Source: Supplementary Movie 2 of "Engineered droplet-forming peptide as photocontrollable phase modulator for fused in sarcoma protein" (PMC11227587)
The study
The authors made a synthetic peptide, JSF1, by joining a short fragment of the protein FUS (residues 50–60) to six arginines through a linker that light can cut. They test how the peptide's physical state, and that of FUS protein, depends on light exposure, in solution and in cells.

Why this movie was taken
It is part of the description of the peptide alone after light exposure ("photoinitiation"). There are no cells and no FUS protein here. JSF1 in phosphate buffer was photoinitiated, mixed with the dye thioflavin T (ThT; 100 µM peptide and 100 µM dye) and put in a glass-bottom dish. ThT, shown in blue to cyan, fluoresces more strongly when bound to amyloid-like, β-sheet-rich material. Single panel, TIRF microscopy (only a thin layer near the glass is lit), 405 nm laser. Images were taken every 30 min; the movie covers a late part of a 16 h incubation, given as 12–16 h (13–16 h in the matching figure). No clock is printed. Scale bar 10 µm.

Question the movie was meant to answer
Does the ThT signal in light-treated JSF1 change over these hours, and if so in brightness, shape, size or position?

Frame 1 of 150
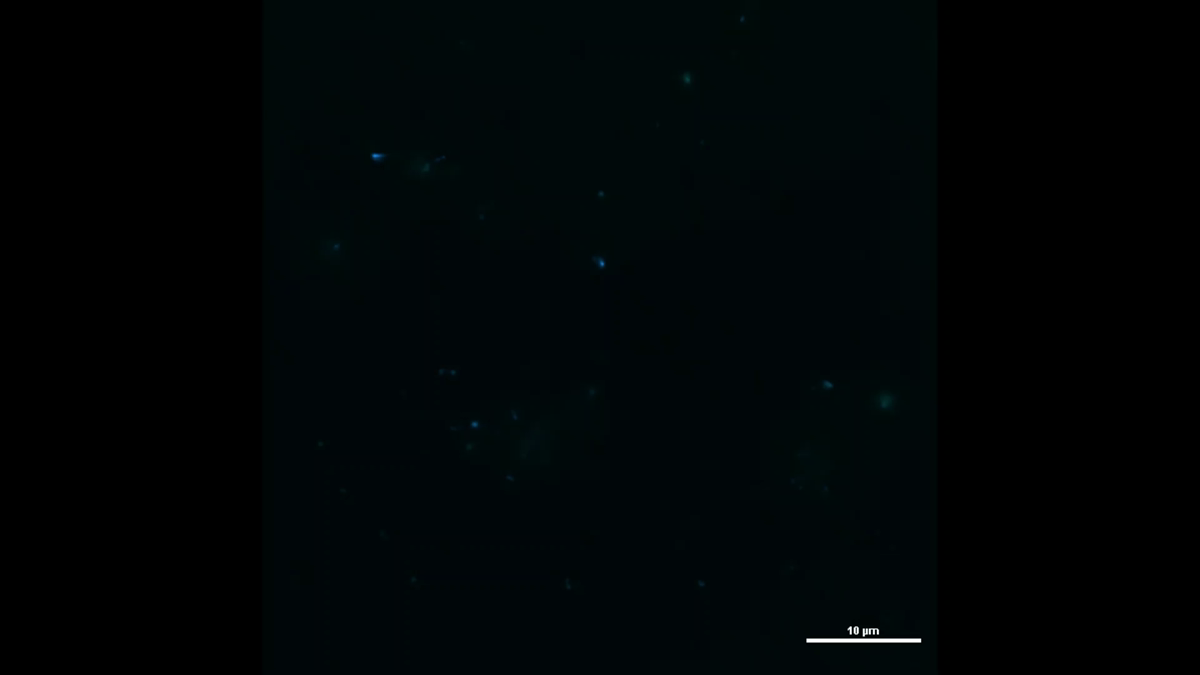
JSF1 is a self-assembling peptide whose ordered stacking is probably held in check by its own charge. Its FUS 50-60 segment comes from the low-complexity domain, inside the stretch (residues 37-94) that forms the core of FUS fibrils (PMC7988016). Short FUS segments such as SYSGYS stack into weakly held, often reversible β-sheets (PMC8551513). The six arginines do not prevent all assembly, since a companion movie shows JSF1 at 3 mM forming round droplets that fuse over minutes. They may mainly block tight stacking, so cutting the linker with light should free the FUS segment to stack. Thioflavin T reports this because it is nearly dark when free, and brightens when β-sheet grooves stop its two rings from rotating. The experiment asks whether these assemblies still grow, change shape or mature late in the incubation.

Here, hours after photoinitiation, some peptide has already assembled into ThT-positive material at the glass. It forms sparse, separate puncta, mostly under about 1 µm, and a few are slightly elongated or paired. Most of the field is dark, so little bound dye lies within the thin TIRF layer, although assemblies deeper in solution would be missed. The faint hazy patches are probably aggregates slightly above the glass, or looser material. No long fibrils are resolved, but puncta this close to the optical limit could hide short ones, and ThT brightness alone does not prove amyloid.

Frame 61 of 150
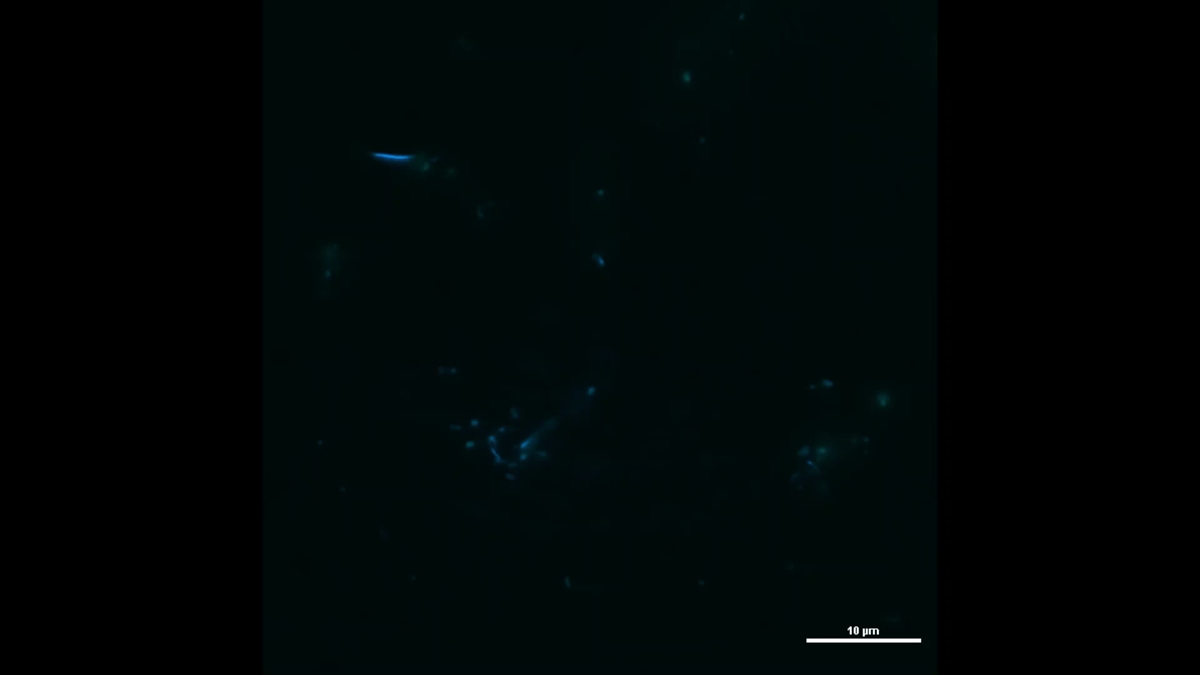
Light-treated JSF1 is still assembling, and some of it now takes an elongated, fibre-like form. For about the first hour the brightest short assembly stays near 1 µm; it then lengthens over two successive 30-min images, by roughly 1.2 µm each, into a smooth, gently curved rod about 3.5 µm long. One end stays nearly in place while the signal extends the other way, which fits freed FUS segments adding to a fibre tip and creating new ThT sites. A preformed fibre settling flat into the TIRF layer could look the same, but would have to do so over two images.

New puncta and short rods gather at two hazy patches, inside one and mostly beside the other, where an arc of puncta forms a few micrometres from the haze centre. Those patches may hold material just above the glass that is landing or seeding further assembly. They are not used up, since the haze brightens too. A tapering streak rising from the haze in one cluster is probably a fibre tilting out of the lit layer. Many isolated puncta keep their place and size, so elongation is selective: perhaps only some assemblies have growth-competent ends. ThT and shape together now favour ordered, β-sheet-like stacking, but do not prove it.

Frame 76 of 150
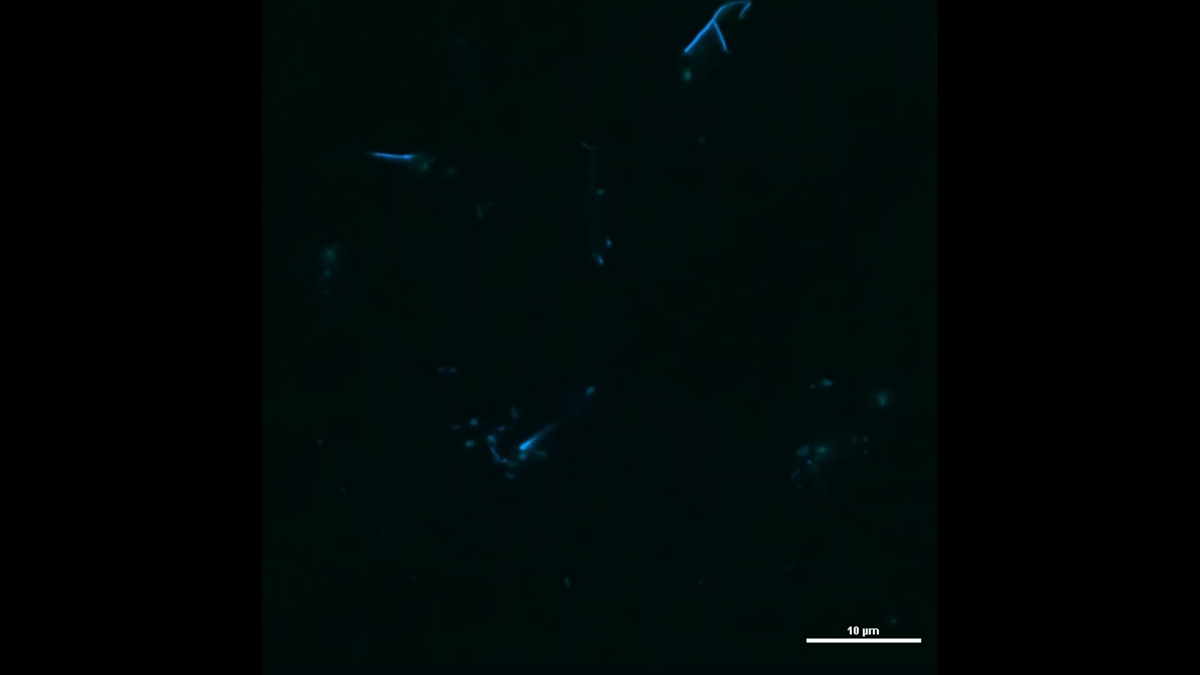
JSF1 fibres now appear as a branched structure several micrometres long, where only faint puncta lay before. Its main strand runs about 7 µm with a bend and a hooked end, and a side arm of nearly 3 µm leaves it. The side arm and hook end close to two of those earlier puncta, which may have been seeds or the first parts of the fibre to touch the glass. Since this interval spans a single 30-min imaging step, fast growth and landing of a preformed fibre cannot be separated. The fork could be a new fibre nucleating on the side of an older one, or two fibres stuck together.

The earlier curved rod adds only about 0.3 µm, well below its previous 1.2 µm per image, so its growth has nearly paused. Other amyloids, such as prion protein fibrils, grow in this stop-and-go way, mostly from one end (PMC10100569); a fibre that has finished settling would also stop. The tapering streak brightens most at its narrow base without moving, consistent with an anchored, tilted fibre gaining ThT-binding material or sinking further into the TIRF layer. Most puncta remain unchanged, so elongation is still selective.

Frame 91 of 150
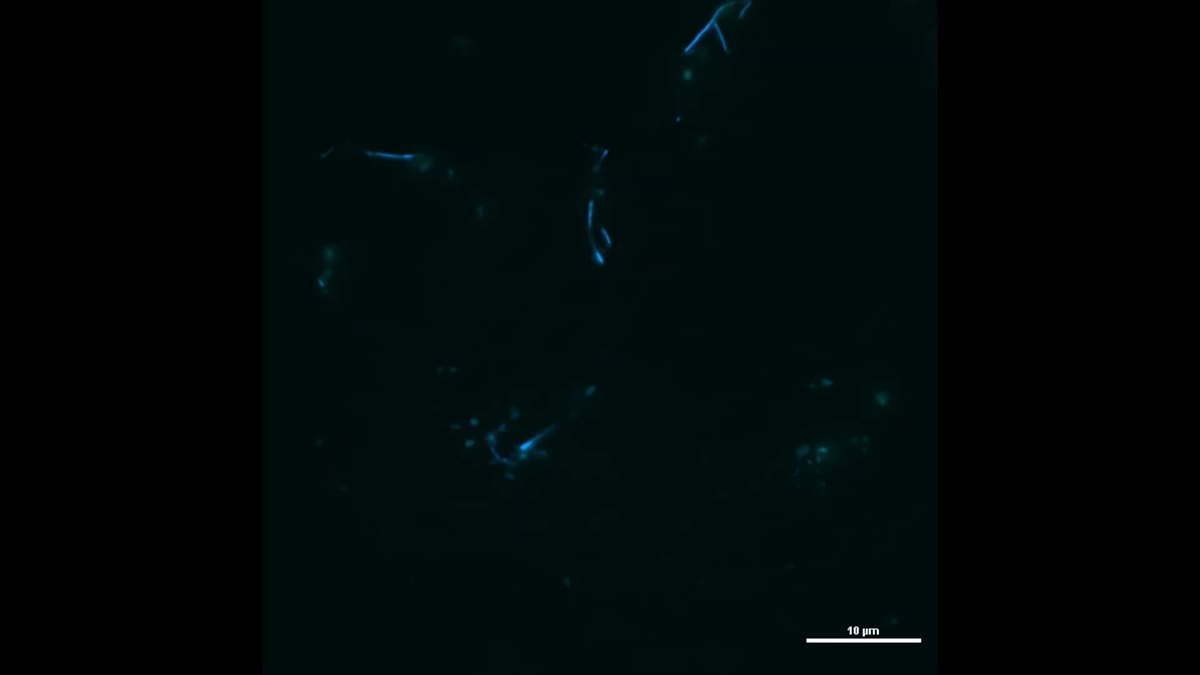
JSF1 fibre formation has moved to a new site: a column of puncta in the middle of the field now carries a curved fibre about 5-6 µm long and a neighbour nearly 2 µm long. Each has one end at an earlier punctum, so those puncta were probably seeds or the first fibre parts to touch the glass. A faint haze already lay along this column, which gives some weight to preformed fibres settling, though growth from the seeds remains possible. The longer fibre is bright near both ends but dim between, probably because its middle bows away from the glass, or binds less ThT.

The branched structure keeps its shape. The older rod gains about 0.5 µm, this time at the end that had stayed still, while the end that grew earlier stays put. A faint strand of about 1 µm appears beyond that newly active end, across a dark gap, so part of a longer fibre may already run there above the lit layer. Fibres thus appear in local bursts and then nearly stop, as expected if they land whole or their tips stall. A few short rods appear elsewhere, while most puncta still do not elongate.

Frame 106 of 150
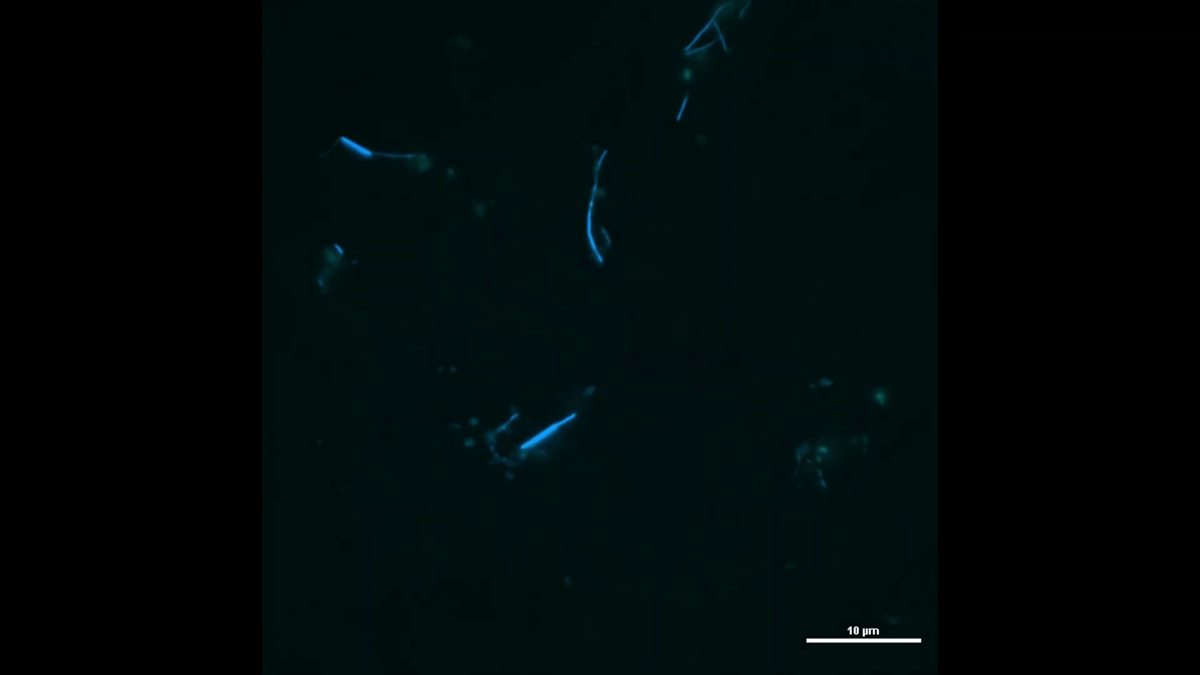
JSF1 fibres are lengthening and joining into longer, thicker structures. The central column is now one continuous fibre about 10 µm long, as the dim stretch and the gap to the short upper piece have filled with ThT signal. The pieces may have grown together, or one bowed fibre may have come down along its length. The tapering streak is now a bright, thick rod of about 5.5 µm with its base unmoved, as expected if a tilted fibre settles flat, though growth may contribute. Its width of about 0.6 µm, twice that of the central fibre, and its thinner tip suggest bundled fibres.

The older rod gains a thick, angled segment about 3 µm long, joined not at the tip that first grew but at the end that was originally stationary. The segment fills the dark gap to the faint strand seen there before, so a bowed fibre coming down onto the glass explains it at least as well as growth from the second end. A side strand makes the branched structure a triangle, and a punctum below it is now a 2 µm rod. Meanwhile the original rod, the branched structure and the central fibre's neighbour dim: probably partial bleaching, dye loss or lifting from the glass, so dimming alone does not show disassembly.

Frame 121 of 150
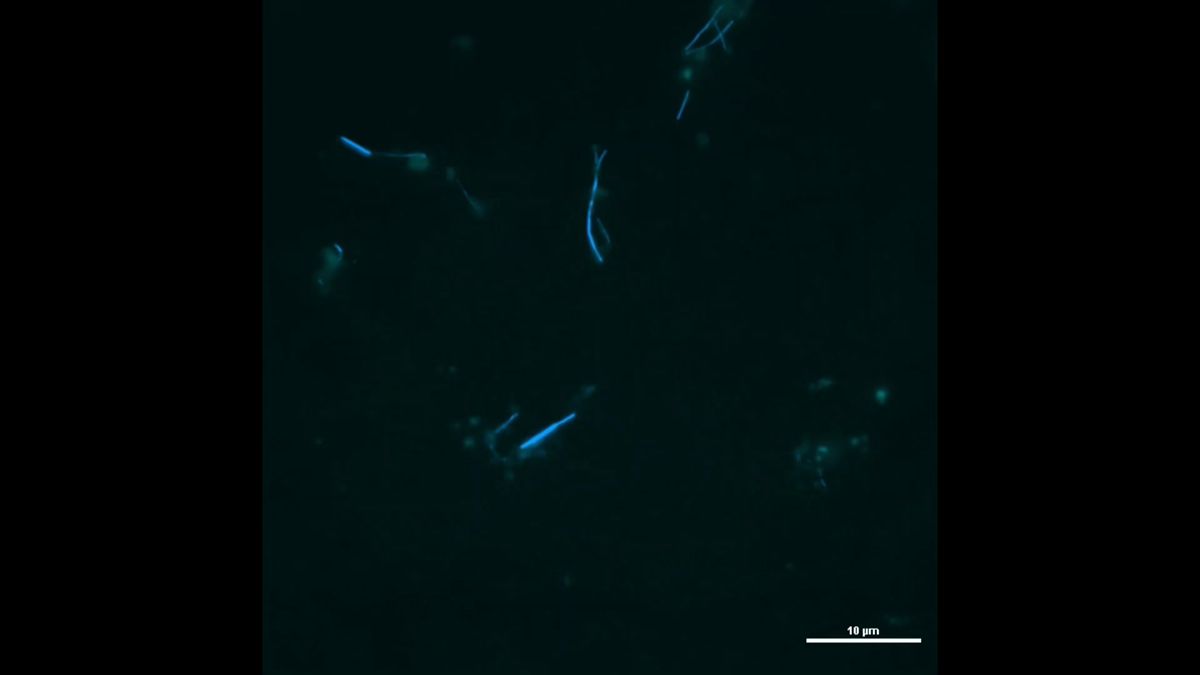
JSF1 fibres are still forming, but the change is now mostly thin additions while the largest rods stay the same length. In the branched structure, the side strand has lengthened from about 3 to 5 µm and now crosses the side arm instead of ending on it. This favours separate fibres overlapping over true branching, at least at that junction. The short rod below grows from about 2 to 2.6 µm along its own axis with its lower end fixed, as expected for one-ended tip addition, although gradual settling could look similar. The central fibre's small neighbour also extends at one end, by about 0.6 µm, while it dims, so a fading fibre can still lengthen.

The central fibre now forks at its top, where a thin arm meets a faint punctum: a second fibre peeling apart, attaching or newly growing. A new thin strand of about 3 µm links two hazy puncta, again placing fibres at existing assemblies. The two thick rods dim and narrow by about 0.1 µm at unchanged length, while the central fibre keeps its width. Even bleaching alone would not narrow a rod, so faint side material may be fading or leaving, although near-saturated signal earlier could add to the effect.

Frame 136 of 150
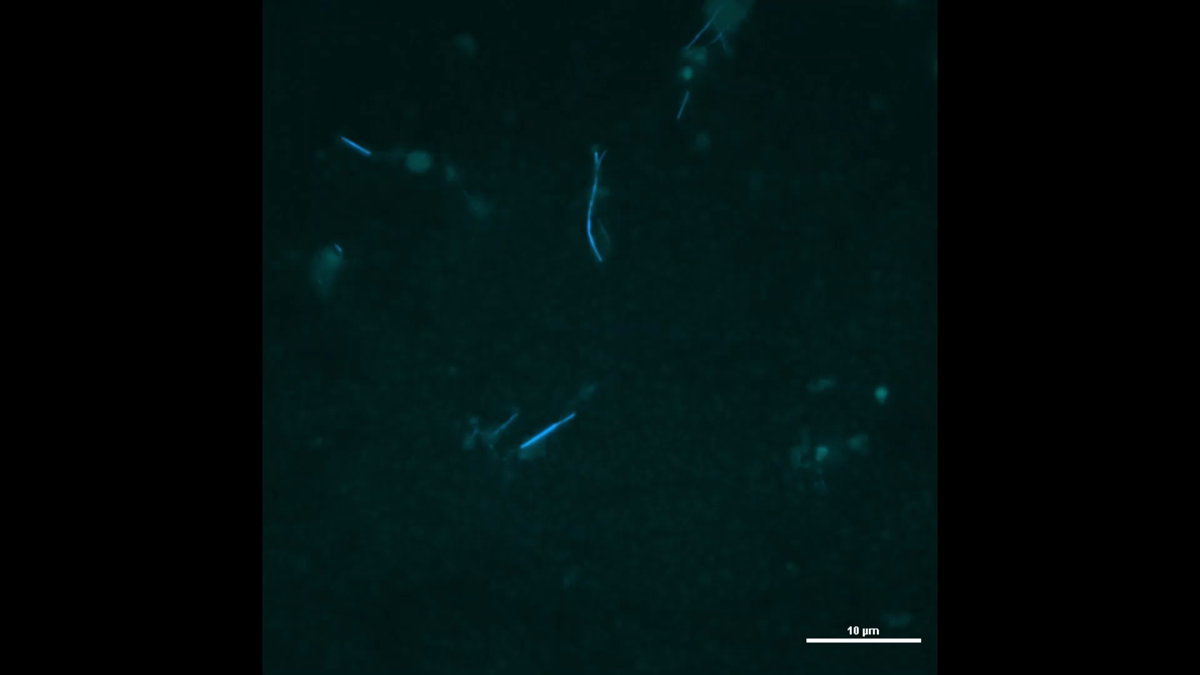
JSF1 fibre elongation has largely stalled in this image, and ThT signal shifts from sharp fibres toward diffuse material. The central fibre, the thick rods and the short rod below the triangle keep their lengths and positions but mostly look thinner and dimmer. Two small changes run the other way. A thin strand about 1 µm long joins two puncta beside the thick lower rod, again at existing assemblies. At the top of the central fibre, the newer arm of the fork brightens while the older arm fades, so material is still being added or settling there.

Thin fibres fade most: the original curved rod is almost lost while its angled extension persists, and the triangle loses much of its lower strand. Bleaching or dye loss is likely, since fibres with few ThT sites would drop out of view first, but the fork shows that fading is not uniform, and lifting or dissolution is possible.

Hazy patches beside several fibres have become broader and smoother, one rounding to about 2 µm. They are probably less ordered peptide gathering near the glass, perhaps droplet-like, as this peptide forms droplets at far higher concentration. However, the background also rises, so deeper illumination or rescaled contrast could exaggerate them; the still-sharp fibres argue against simple defocus.

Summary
JSF1's six arginines probably limit ordered stacking, although a companion movie shows it forming fusing droplets at 3 mM. Cutting the linker with light should free FUS 50–60 to stack into assemblies that restrict and brighten ThT. The movie holds ten separate images, each held for 15 frames. The times below count from the first image at the stated 30 min per image; the full 4.5 h is slightly longer than the quoted 12–16 h, so clock times are uncertain by about half an hour or more.

At the start (frame 1), JSF1 formed only sparse puncta and haze near the glass, and changed little for about an hour. One punctum then extended over two images into a curved rod by 2 h (frame 61). A fork-shaped structure appeared at 2.5 h (frame 76) and a central fibre at 3 h (frame 91), at sites with earlier puncta or haze. By 3.5 h (frame 106), the central fibre was continuous over roughly 10 µm, a tapering streak had become a thick rod, and the first rod had gained a segment at its originally stationary end. Additions at 4 h (frame 121) were mostly thin. In the last image, at 4.5 h (frame 136), elongation had nearly stopped, most fibres had dimmed, and hazy deposits had broadened.

Throughout, assembly at the glass was local and intermittent. Growth in place cannot be separated from fibres settling into the lit layer.

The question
Yes, the ThT signal changes in shape, size, brightness and location. The movie shows this clearly but explains it only partly. Puncta-dominated material gives way to fibres up to about 10 µm long (frame 1 against 76, 91, 106 and 121). ThT-positive fibres appear at new sites, while established fibres mostly keep their places. Summed fibre signal peaks at frame 106, but individual fibres peak at different times, usually in or just after the image where they appear, and then fade. Haze and background rise through most of the movie, fastest at the end.

Fibre shape plus ThT supports β-sheet-like stacking but does not prove amyloid. Without an unlit control, the movie cannot show that light caused the change. Bleaching, landing or contrast scaling could contribute.

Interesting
1. Fibres mostly emerge beside existing assemblies, yet most puncta never elongate. Some puncta may be seeds and others inert or disordered; I am moderately confident that the sites differ. Adding differently labelled fresh peptide would separate tip growth from landing, and atomic force microscopy could compare puncta structures.

2. Hazy deposits broaden and round while neighbouring fibres dim. Uniform bleaching cannot explain these opposite trends, so looser or droplet-like peptide may coexist with, or draw from, the fibres. My confidence is low because background also rises. At equal brightness, haze and fibres also differ in hue, so two overlaid signals are possible and the haze may not be β-sheet-bound ThT. Confocal stacks, photobleaching recovery and a second, non-ThT peptide label would test this.

3. Several isolated puncta away from the fibres fade gradually, some from the first hours, and are faint or lost by frames 121–136 while fibres lengthen elsewhere. Small assemblies may dissolve and feed fibres, but bleaching or detachment is equally plausible, so confidence is low. Imaging unexposed fields only at the end would test bleaching. It would also show whether the 405 nm laser cuts remaining intact JSF1 and drives assembly itself.

